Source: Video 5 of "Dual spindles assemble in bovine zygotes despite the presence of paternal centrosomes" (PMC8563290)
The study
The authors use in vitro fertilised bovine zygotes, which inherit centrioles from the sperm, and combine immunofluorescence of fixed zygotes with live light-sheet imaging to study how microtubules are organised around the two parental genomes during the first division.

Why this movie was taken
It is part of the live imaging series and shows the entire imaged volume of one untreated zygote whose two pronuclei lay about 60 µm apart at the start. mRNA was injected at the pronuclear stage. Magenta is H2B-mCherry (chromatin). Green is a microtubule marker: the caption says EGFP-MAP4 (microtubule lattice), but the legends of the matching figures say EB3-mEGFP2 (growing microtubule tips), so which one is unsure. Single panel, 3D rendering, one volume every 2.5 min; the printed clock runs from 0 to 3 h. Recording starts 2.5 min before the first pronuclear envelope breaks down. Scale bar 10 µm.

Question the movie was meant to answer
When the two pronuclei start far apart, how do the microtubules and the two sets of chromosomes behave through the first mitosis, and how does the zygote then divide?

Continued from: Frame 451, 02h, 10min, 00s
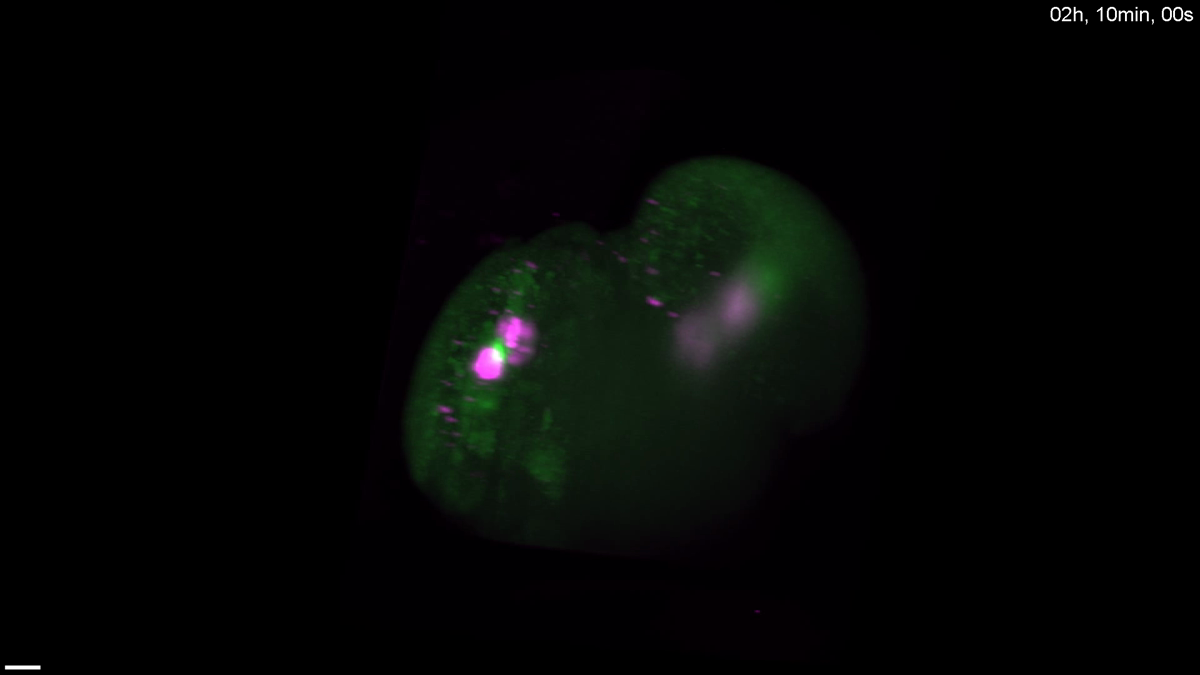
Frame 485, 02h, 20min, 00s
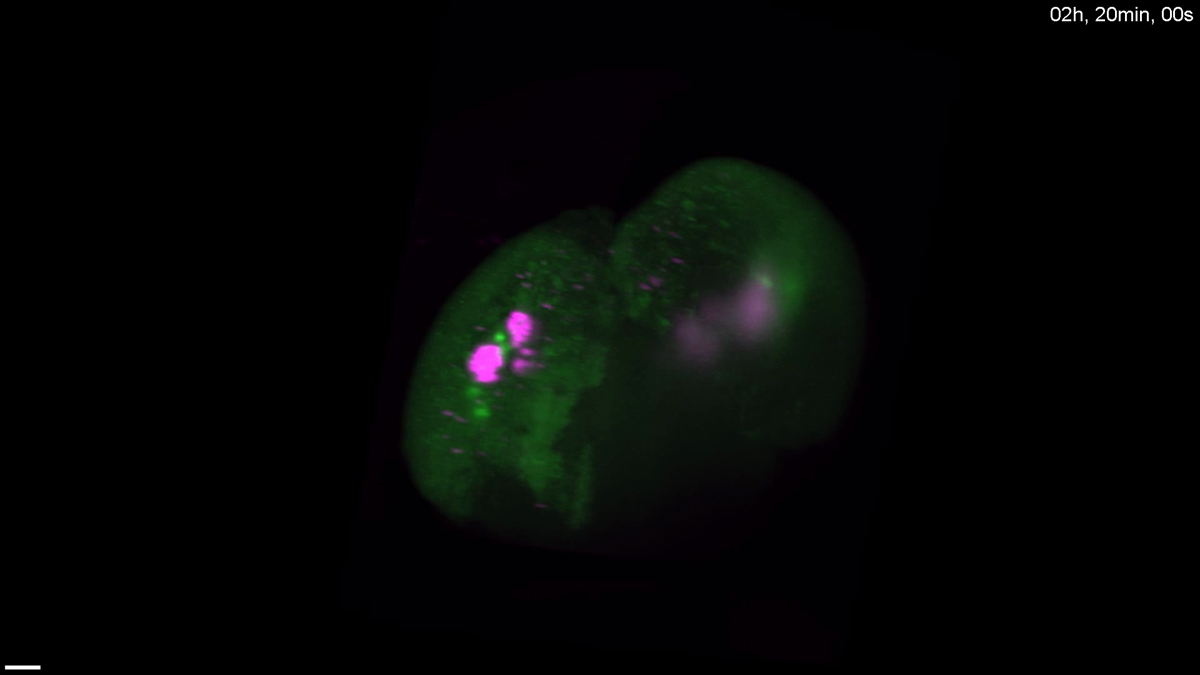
The main furrow keeps ingressing between two emerging cell bodies. The open cleft narrows and the outer lobe presses against its neighbour, turning it into a deep crease. A line from the crease to the opposite indentation now runs through the distant spindle's inner sister, having moved inward across that spindle. Both distant sisters could therefore stay together in the outer blastomere. The indentation near the cortex-side spindle softens, weakening the case for a second furrow.

On the cortex side, the lobed inner sister resolves by 2 h 12.5 into one compact body with smaller H2B bodies beside it. These are probably chromosomes left out of the main mass, which could form micronuclei; no envelope marker confirms this. From 2 h 17.5 a fainter H2B lobe also appears between the distant sisters, perhaps lagging chromatin. The microtubule bundle between the cortex-side sisters shrinks to a small spot, probably a midzone remnant. Beyond the outer sister a pair of foci appears by 2 h 15 to 2 h 17.5, and a similar pair, one bright against the chromatin and one nearer the cortex, appears beside the distant outer sister; these are probably duplicated centrosomes becoming distinct again after mitosis.

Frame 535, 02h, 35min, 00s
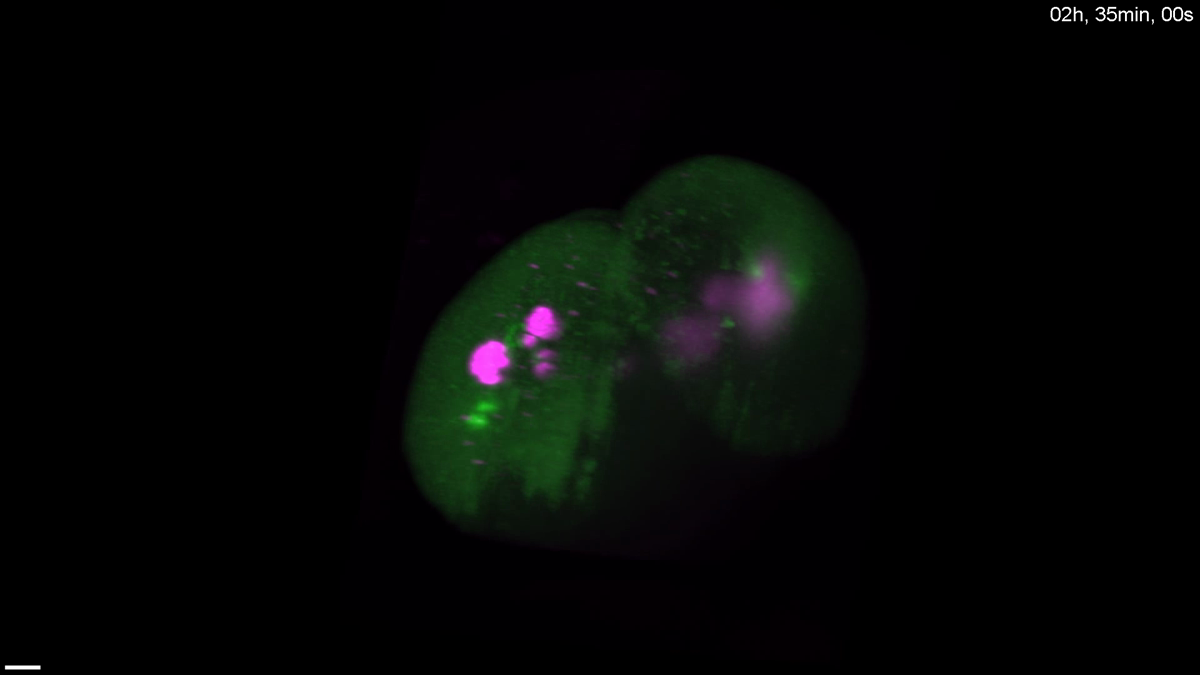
The zygote is splitting into two cell bodies in a way that appears to keep both sister sets of each genome together. The outer lobe rounds up along its lower side and its crease flattens against its neighbour, consistent with late ingression and cell-cell contact. Both cortex-side sisters lie in one body. Both distant ones appear to lie in the other, with the line between the two clefts now passing about 7 µm inward of the inner one, though depth is unresolved. The cortex-side surface smooths, so a second furrow now looks unlikely.

The cortex-side sisters round up and enlarge slightly as they part from about 13 to 17 µm, as expected for nuclei reforming. A small body appears beside the inner one by 2 h 25 and the earlier small bodies persist, so this genome is probably becoming several nuclei. The midzone remnant stretches and fades. The paired foci beyond the outer sister stay close, about 4 to 5 µm apart, whereas the pair beside the distant outer sister moves apart from about 7 to 11 µm, as separating centrosomes would. The third distant H2B lobe persists, so it may be another nuclear fragment.

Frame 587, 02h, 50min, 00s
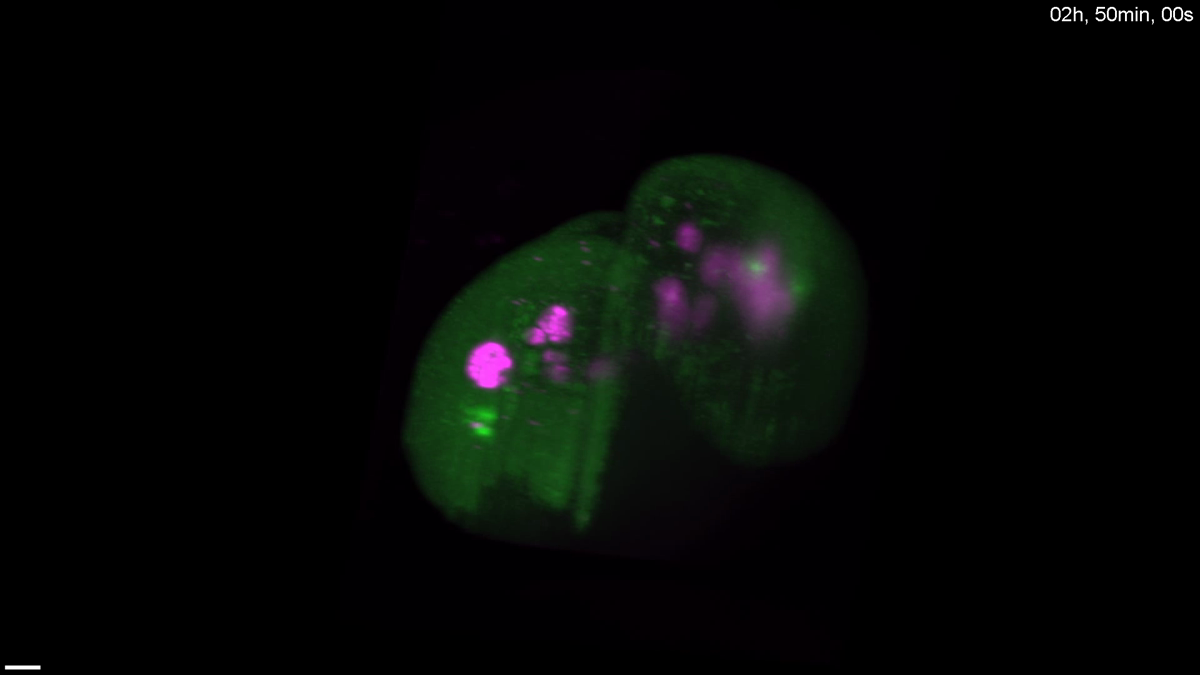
Both genomes are settling into interphase as groups of separate chromatin bodies. In the distant blastomere, the inner H2B haze breaks up steadily from 2 h 40, and by 2 h 50 about four small bodies lie inward of the broad outer mass. They probably contain chromosomes that scattered or lagged and then enclosed separately, giving several nuclei or micronuclei. Less scattering as the blastomeres shift may also have revealed bodies that were already there.

The cortex-side outer sister stays one mass of about 12 µm with a more mottled interior, consistent with decondensation. Its inner partner becomes more lobed as the sisters part to about 21 µm, and a faint body becomes clearer near the cell boundary; which genome it came from is unclear.

The boundary now sharpens, and the distant bodies appear to lie on its outer side, strengthening the idea that each genome's sisters stay together. Paired microtubule foci persist beside both outer sisters, and the distant pair is now about 12 to 13 µm apart, supporting duplicated centrosomes, although centrioles are unlabelled.

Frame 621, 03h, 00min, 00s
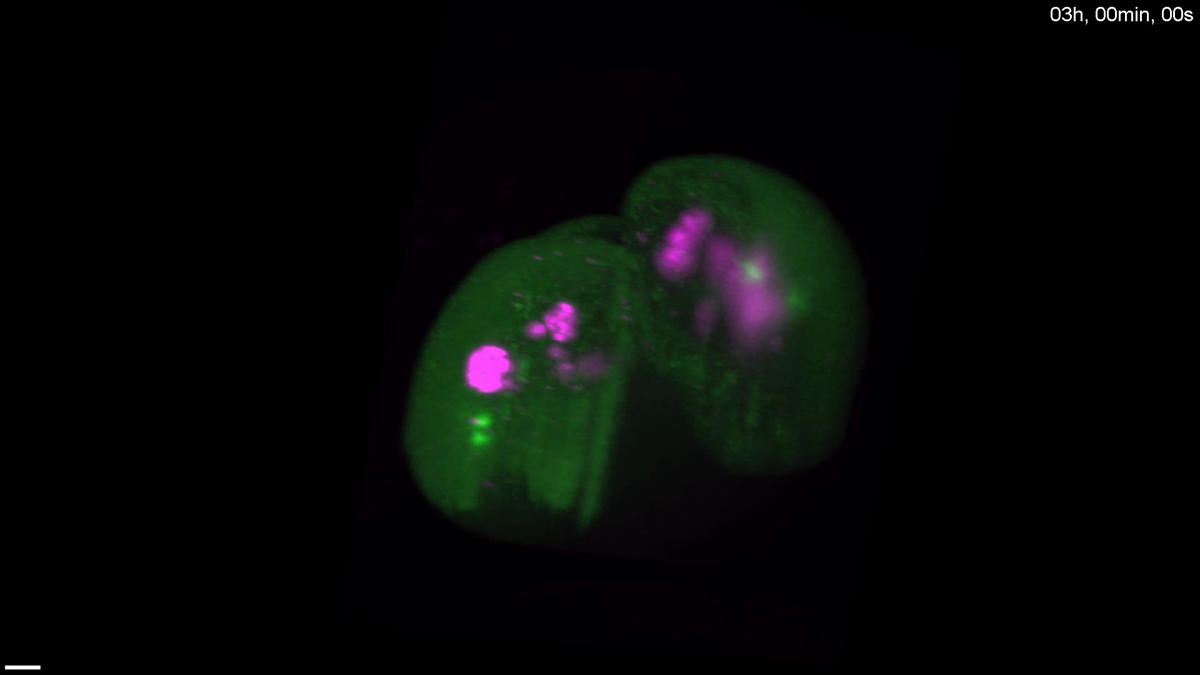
The two blastomeres have probably settled into early interphase with several nuclei each, and nuclear bodies are still moving. In the distant blastomere, two inner H2B bodies about 18 µm apart close up around 2 h 55 and form one elongated, lobed cluster by 3 h, while a fainter neighbour barely moves. Microtubule motors may gather them, but rotation in depth could also line them up in projection; fusion is not shown.

The faint body near the boundary moves a few µm toward the cortex-side inner cluster, so it more probably belongs to that blastomere. The outer sister there becomes rounder and more uniform, consistent with continued decondensation, although saturation could hide texture. Its paired foci stay about 4 to 5 µm apart, and the distant pair persists at about 13 µm, supporting two centrosomes per cell.

The genomes never visibly united: each divided in its own spindle, and cytokinesis apparently separated the genomes instead of their sisters. Each blastomere would then inherit both copies of one parent's genome, though depth blur leaves this unproven.

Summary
A bovine zygote normally builds a spindle around each parental genome and fuses the two before segregation (PMC9528162). Here the pronuclei start about 60 µm apart, each probably with one centrosome on its outer side. The cortex-side pronucleus enters mitosis in the first minutes, and the distant envelope becomes permeable at 17.5-20 min. Each genome then collects microtubules, and by 1 h two separate spindles stand about 70 µm apart, each with one obvious outer pole that moves toward the cortex. The weaker inner half of the cortex-side spindle is probably organised around chromatin. Anaphase starts in both spindles at about 1 h 42.5-1 h 45, though the distant sisters resolve only at 1 h 52.5, probably through a shared APC/C trigger. The cortex dimples on both flanks of the distant spindle at 1 h 55, and the furrow deepens until two blastomeres are distinct by 2 h 35-50. From about 2 h 12 the inner chromosome sets break into several bodies. By 3 h each blastomere appears to hold several nuclear bodies and paired microtubule foci.

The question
The movie answers the question partly. It shows clearly that distant genomes need not unite: each assembles its own spindle (42.5 min to 1 h) and segregates separately (1 h 42.5 to 1 h 52.5), and no microtubule bridge is visible. Division is also clear, with one main furrow producing two blastomeres (1 h 55 to 2 h 35). The partition of chromosomes is less certain. Frames from 2 h 35 to 3 h suggest that both sister sets of one genome stay in one blastomere and both sets of the other in its partner. Such segregation of a parental genome into one blastomere after a bipolar division is reported for bovine zygotes (PMC9528162). Blur and unresolved depth leave it probable here, and one zygote cannot show how usual it is.

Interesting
1. In both spindles, the outer sister set stays largely in one mass while the inner set is spread or trailing in anaphase and later fragments (2 h 12 to 3 h). A sibling zygote with adjacent pronuclei and a focus at each pole (Video 1) ends with one round nucleus on each side. Poles without a strong centrosome may gather chromosomes poorly. I am fairly sure on the cortex side, less so on the distant side. Labelling centrioles, kinetochores and nuclear envelope, or ablating an outer centrosome, would test this.

2. The spindles enter anaphase within a frame or two of each other, despite envelope breakdown staggered by about 15 min. A cytoplasm-wide trigger is likely, but coincidence is possible in one embryo. A cyclin B reporter, combined with laser damage to one spindle, would show whether either can delay the other.

3. The furrow first crosses the distant spindle near its outer sister, shifts inward across it by 2 h 20, and seems to end between the genomes. The sisters separate little: 40 min after anaphase the cortex-side pair is about 15 µm apart, an eighth of the cell's length, whereas in Video 1 sisters by then span about half the visible cell and the furrow passes between them. Weak elongation may leave both sisters on one side of a furrow steered by the outer asters; blastomere rotation may also mislead us, so confidence is low. A membrane marker and RhoA biosensor, with midzone or aster ablation, would distinguish these.

